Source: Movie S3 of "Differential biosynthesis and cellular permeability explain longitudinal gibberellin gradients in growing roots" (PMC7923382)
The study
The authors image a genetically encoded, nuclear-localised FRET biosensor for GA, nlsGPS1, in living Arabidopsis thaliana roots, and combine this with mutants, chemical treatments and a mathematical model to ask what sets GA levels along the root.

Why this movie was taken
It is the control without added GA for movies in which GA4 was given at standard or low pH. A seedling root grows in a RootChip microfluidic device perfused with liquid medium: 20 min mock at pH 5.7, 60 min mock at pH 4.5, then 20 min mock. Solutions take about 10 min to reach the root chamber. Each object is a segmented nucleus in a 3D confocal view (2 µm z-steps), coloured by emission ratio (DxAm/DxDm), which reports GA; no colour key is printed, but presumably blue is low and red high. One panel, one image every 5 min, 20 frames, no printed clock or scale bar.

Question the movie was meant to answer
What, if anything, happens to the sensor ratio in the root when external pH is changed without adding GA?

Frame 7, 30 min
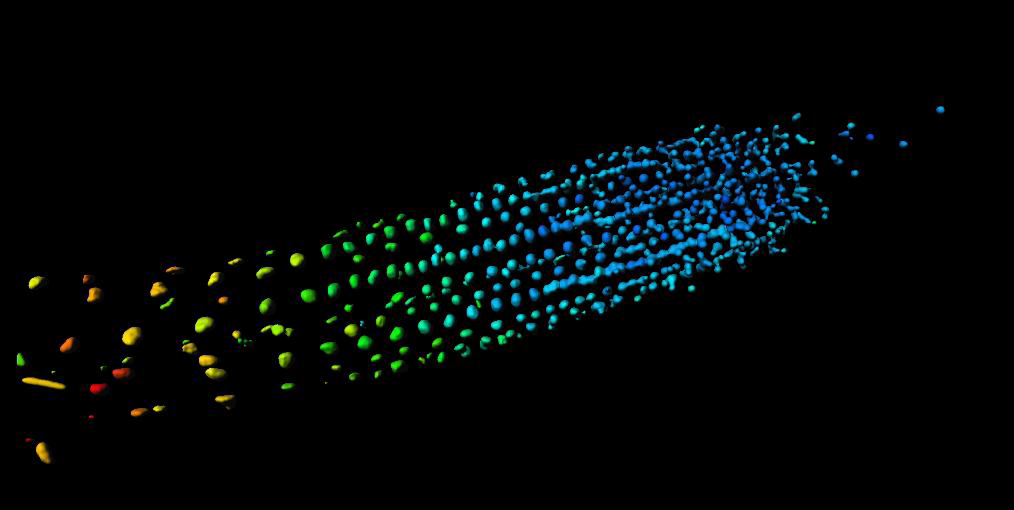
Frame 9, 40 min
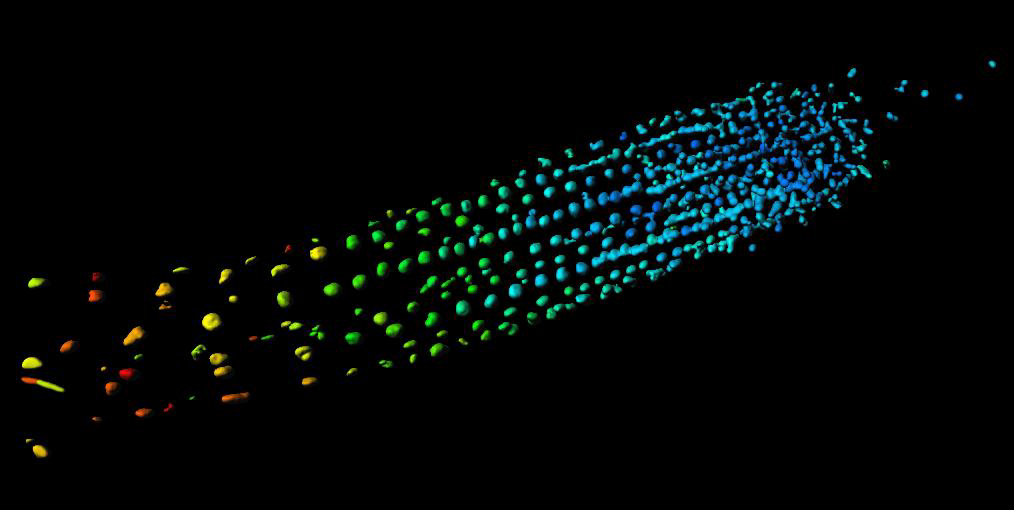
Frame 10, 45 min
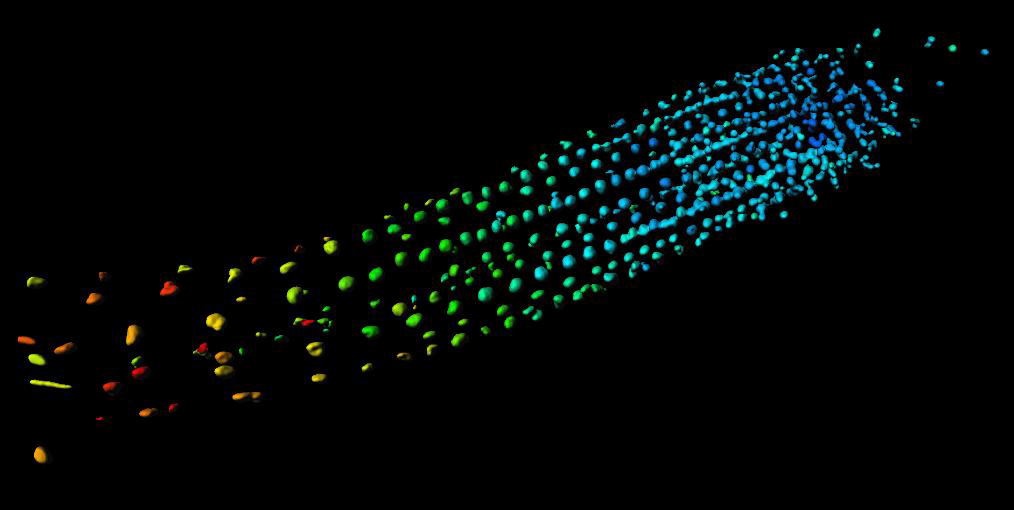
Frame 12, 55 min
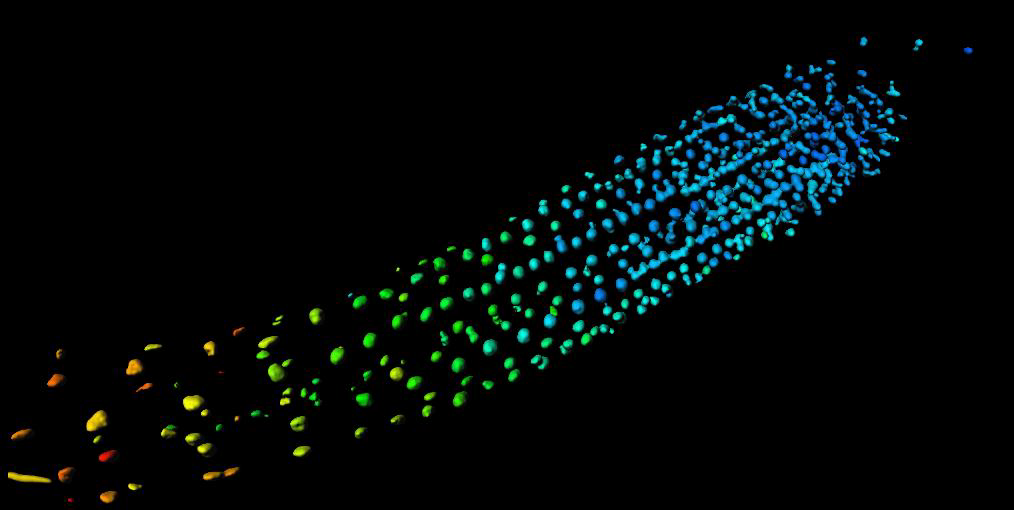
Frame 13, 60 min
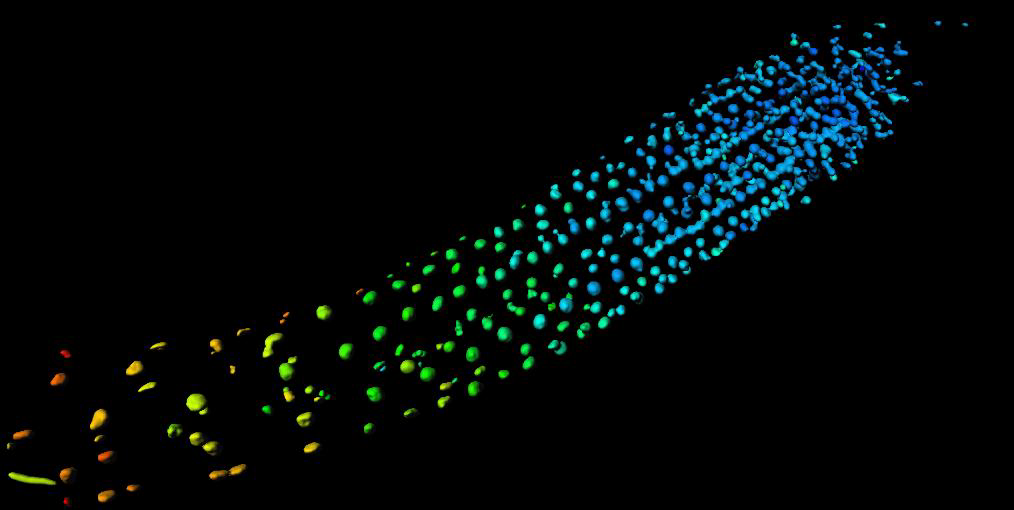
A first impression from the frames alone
Acid-timed burst of elongation with almost no change in the GA readout. Seen: gaps between nuclei begin to widen faster at 30-35 min and reach about seven times the baseline extension rate at 35-40 min by the earlier tracking, just when pH 4.5 medium should arrive, while mature nuclei hardly move. The sensor ratio changes only slightly. Known: low wall pH activates expansins and loosens walls. Inference: growth can accelerate several-fold without a matching rise in nuclear GA, so growth changes in the GA4 pH 4.5 movies cannot simply be credited to GA.

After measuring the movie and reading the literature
Acid medium triggers a burst of root growth
In three of three filmed roots, growth sped up several-fold soon after mildly acidic liquid was due to arrive; in the one root given acid without added gibberellin, the gibberellin sensor changed only slightly during the burst.

What could not be tested comes first: acid without GA4 is shown in one root only, no movie has a wall-pH reporter, a tracer for arrival or a mutant, and cause is judged from timing.

The movie was made to ask whether acid alone changes the gibberellin (GA) sensor. It also shows that growth changes. I straightened the root in every frame and matched nuclei along its axis; synthetic stretches were recovered exactly. Before acid, the visible growth zone lengthens by about 1.2 % per 5 min. At 35-40 min, the second interval after pH 4.5 medium should arrive, it lengthens by 8.4 %, then 5.8 % and 4.5 %, and settles near 1.8 %. The proximal match at the peak is weak, but the distal 400 px alone jumps from at most 1 % to 6.6 %, and no rigid shift explains it. The division zone also stretches in that interval. The sevenfold figure stands; the 30-35 min onset is marginal.

A burst appears at 3 of 3 acid steps. In S1 growth stays near 0.7 % through mock, GA4 at pH 5.7 and washout, rises to 3.3-6.4 % with acid GA4, and returns to 0.5 %. In S2 the burst reaches 5.7 % around the acid step. Three things count against a simple account. S2 shows a small second rise, to 1.9 %, near its GA4 pH 5.7 step. S2 stays fast for about 10 min past nominal acid end. S3 decays under continued acid and does not slow at the nominal return to pH 5.7. S2 also lacks three frames, so its clock is uncertain.

The S3 sensor shows a brief small rise around 40-50 min, then a larger slow fall. So "almost no change" describes the burst better than the whole movie. In S1, GA4 at pH 5.7 moves the sensor strongly without changing growth in that window. Growth and GA readout thus separate in each direction, in one root each.

The best explanation is that acid caused the burst; wall loosening is inferred, and an ionic or osmotic difference in the acid medium is not excluded. The decay fits known damping of apoplast pH, again by inference.

The paper reports the unchanged sensor; I found no growth response in its text, Fig. 4 or the supplement text searched. It does not credit growth in these movies to GA. The nearest opened paper reports reversible pH control of chip-grown root growth. The result is real and largely expected, useful mainly as an unnoticed internal control.

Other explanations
1. Flow, pressure or touch at a medium switch (about 5 %). Against: 2 of 2 pH 5.7 switches in S1 show nothing. For: a small rise near the S2 GA4 pH 5.7 step, and no GA-free same-pH switch before acid.
2. Stage movement, rotation or depth tilt as the whole burst (about 3 %). Against: rigid shift cannot align nuclei, strain is graded, and the burst repeats. Tilt may add to single frames (35-40, 60-65).
3. Osmotic or ionic difference of the pH 4.5 medium (about 7 %): not excluded; its recipe is not in the passages read.
4. GA-driven growth: not supported for S3 (no GA added, sensor nearly still). For S1 and S2 the acid pulse also carries GA4 and raises the sensor, so a GA contribution there is not excluded.
5. Release of a root growing slowly in the chip rather than stimulation above normal: compatible with acid growth and not separable here.

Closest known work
Nearest, opened: PMC13384898 (Nature Plants 2026). Chip-grown Arabidopsis roots switched between pH 5.5 and 7: growth drops on alkalinisation and gradually returns on re-acidification; it says earlier work showed that external pH changes root elongation rate. Same: reversible pH control of root growth in a chip. Differs: 5.5/7 not 5.7/4.5, no GA sensor, return to initial values rather than an overshoot burst. Left as new: the 5.7-to-4.5 burst seen together with a nuclear GA readout, in one root.
Opened: PMC10414970, surface pH and growth, no comparable acid step in the passages read. PMC12290282, apoplast pH responds strongly to short transfers then damps; growth response not measured. PMC10264606, review: apoplast acidification promotes and alkalinisation rapidly inhibits root elongation. PMC12684920, later GA root model; the search terms returned no acid-growth passage.
Abstract only: PMC2789103, acid growth and expansin creep.
Not readable: PMC5474774, PMC7612300, PMC6104345, so an earlier acid burst there cannot be ruled out.

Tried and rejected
Coherent point drift on nuclear centroids fitted poorly (10-52 % matched) and was dropped. The first search range missed large midline-origin offsets in S1 and was widened to 330 px. Reversal on acid removal: seen in S1, delayed in S2, not seen in S3 (at most one interval after nominal arrival). Dilution of GA by the burst: the late hue drift is in that direction, but a smaller drift exists before acid, and bleaching or display scaling cannot be excluded.

